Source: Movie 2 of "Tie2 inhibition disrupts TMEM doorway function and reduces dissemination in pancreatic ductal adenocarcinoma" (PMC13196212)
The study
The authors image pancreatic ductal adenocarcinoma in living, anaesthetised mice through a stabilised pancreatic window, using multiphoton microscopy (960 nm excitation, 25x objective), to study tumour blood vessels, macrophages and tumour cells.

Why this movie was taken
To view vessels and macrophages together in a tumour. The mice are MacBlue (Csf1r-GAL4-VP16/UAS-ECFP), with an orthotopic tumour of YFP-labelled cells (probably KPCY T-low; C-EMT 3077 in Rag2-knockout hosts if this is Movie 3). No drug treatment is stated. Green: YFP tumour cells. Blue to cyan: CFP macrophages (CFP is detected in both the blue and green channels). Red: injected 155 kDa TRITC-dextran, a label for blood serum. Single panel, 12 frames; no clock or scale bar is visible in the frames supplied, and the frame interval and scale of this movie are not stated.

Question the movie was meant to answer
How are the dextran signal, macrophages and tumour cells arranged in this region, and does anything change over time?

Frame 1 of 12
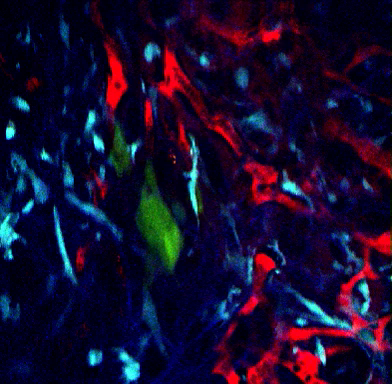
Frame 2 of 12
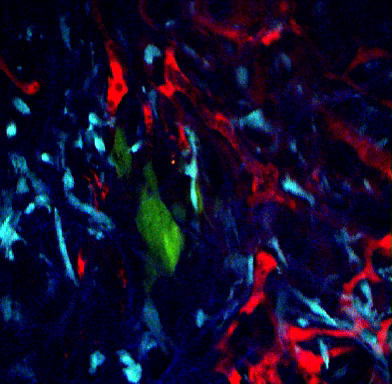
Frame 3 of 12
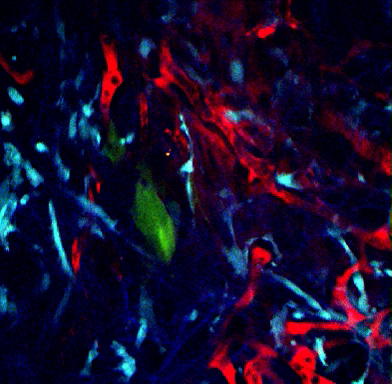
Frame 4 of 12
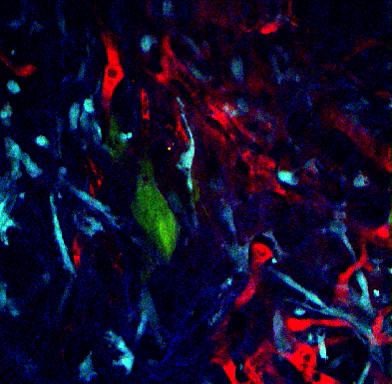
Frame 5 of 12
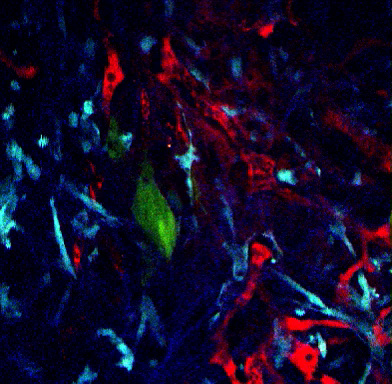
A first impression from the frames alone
Supposed vessel segment may be a dextran-laden, CFP-negative cell. Seen: a tapered body keeps a fixed round, nucleus-like gap and sometimes a second gap, and stays relatively bright while nearby upper channels become patchy. Known: phagocytes take up dextran, and MacBlue CFP marked only about 10% of macrophages in a mouse skin carcinoma (PMC4138162). Inference: intracellular dextran would explain the stable gap and slower fading. If so, counting all dextran as vessel would overstate perfusion.

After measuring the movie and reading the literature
Dark spot in dextran shape: probably blood cells
One spindle-shaped, dye-filled object in a mouse pancreatic tumour keeps a round dark spot for about half an hour, but a connected vessel in the same movie holds a similar lasting spot, so the object is more likely a vessel segment holding unlabelled blood cells than a dye-filled cell, although no test here can settle it.

The tests that would decide this cannot be run here: there is no vessel-wall label, nuclear dye, second dextran, z-stack or fast flow imaging. What follows concerns one body in one movie.

In this mouse pancreatic tumour, red dextran fills a tapered body above a small YFP tumour cell. The first reader suspected a phagocyte that had taken up dextran, its nucleus showing as a dark gap.

The gap is real, visible in 12 of 12 frames and about 5-7 um across; a second gap appears in 9 of 12. Whether it is fixed is not settled. It stays in one part of the body, scattering by about 2 px per axis, no more than a gap in a control vessel does. The spacing between the two gaps varies from 10 to 19 px, which suggests separate moving objects, although focus drift could do the same.

The slower fading is only partly confirmed. From frame 1 to 12 the body keeps 0.70 of its red; 5 of 9 other objects lose more and 4 of 9 lose less. In later frames 7 of 9 lose more, two of them barely. The body is the slowest of the upper objects, which counts against my reading. Early clipping understates its decline, and cyan and YFP dim too.

The strongest argument is a control in the same field. One lower-right vessel with a connected channel shows gaps in 10 of 12 frames, and after drift correction one lies near the same place in 7 of 12. A lasting gap therefore does not identify a nucleus. Two large vessels in Supplementary Material 4 also hold dark cells. The smooth, vessel-bright fill and long tails fit plasma better than endocytosed dextran, which normally sits in vesicles (established knowledge). Lack of CFP fits either view; MacBlue does mark few tumour macrophages.

I put a vessel segment holding unlabelled blood cells at about 65%, a vessel with a fixed wall structure at about 14%, and a dextran-filled cell at about 18%. Against the first: the gap is more constant than the control's, no cell is seen crossing, and no junction with a named vessel is visible. Arrest or slow flow is inferred, at about 3 min per frame.

Fig. 1B shows this field with the body unlabelled; the paper discusses leakage beside it. Blood-cell shadows that stay in place in dextran-filled capillaries are known, as are non-flowing tumour vessels. The likely reading is ordinary; only the less likely one would be new.

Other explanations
1. Living CFP-negative phagocyte loaded with dextran (about 12%). For: nucleus-sized gap in 12 of 12 frames; slow fading; no CFP in the body (blue 14-19 against 22-33 in the surrounding ring); about 10% of F4/80+ macrophages were ECFP+ in a MacBlue skin carcinoma. Against: endocytosed dextran is normally vesicular (established knowledge) while this fill is smooth; second gap in 9 of 12 frames; about 80 um long. CFP absence fits plasma equally.
2. Dying or leaky spindle cell flooded with dextran, nucleus excluded (about 6%). For: smooth fill, tapered ends, lasting gap. Against: second gap and changing spacing; no sign of death tested.
3. Real vessel with a fixed luminal structure, such as an endothelial nucleus bulge or tissue pillar (about 14%). For: position in 12 of 12 frames. Against: changing gap spacing, which focus drift could mimic.
4. Display, focus or noise artefact (about 3%). Clipping affects frames 1-2; the gap is deep in unclipped frames.

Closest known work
Nearest: PMC10495839 (opened). Same: two-photon imaging, 150 kDa dextran plasma, blood cells as dark shadows that stay in place during stalls. Differs: mouse cortex, fast imaging. What is left as new is only one unlabelled example in a pancreatic tumour, not proved to be a stall.
PMC9198798 (opened): same window and 155 kDa dextran; vessels recognised by flowing erythrocytes; transient leakage. No lasting gaps in the passages read.
PMC4757793 (opened): about half of human melanoma vessels do not support flow; no gaps.
PMC4138162 (opened): confirms about 10% ECFP+ tumour macrophages; not the identity of this object.
PMC6048163, PMC4390612, PMC8674234 (opened): nothing decisive. PMC4711745 (opening only): tumour macrophages take up nanoparticles. PMC4560669: not in the open collection.

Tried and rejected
Whole-field registration on green gave up to 12 px drift with non-uniform motion, so I aligned on the body outline. Its error was not calibrated, and I withdraw the claim that gap displacement alone shows movement. Simple thresholding opens at the gaps in frames 10-11. The ring detector missed the main gap in frames 10 and 11 and its lower and tail hits are mostly off-body; not used. Ring-like gaps in the upper tail around frames 2-5 are by eye only. The control gap detector found nothing in frames 9-10, and its gaps in frames 1, 2 and 4 lie elsewhere. Blue inside the main gap (11 against 18 in the body) gives no sign of a CFP+ blood cell. Decay rates not fitted because of clipping and drift.

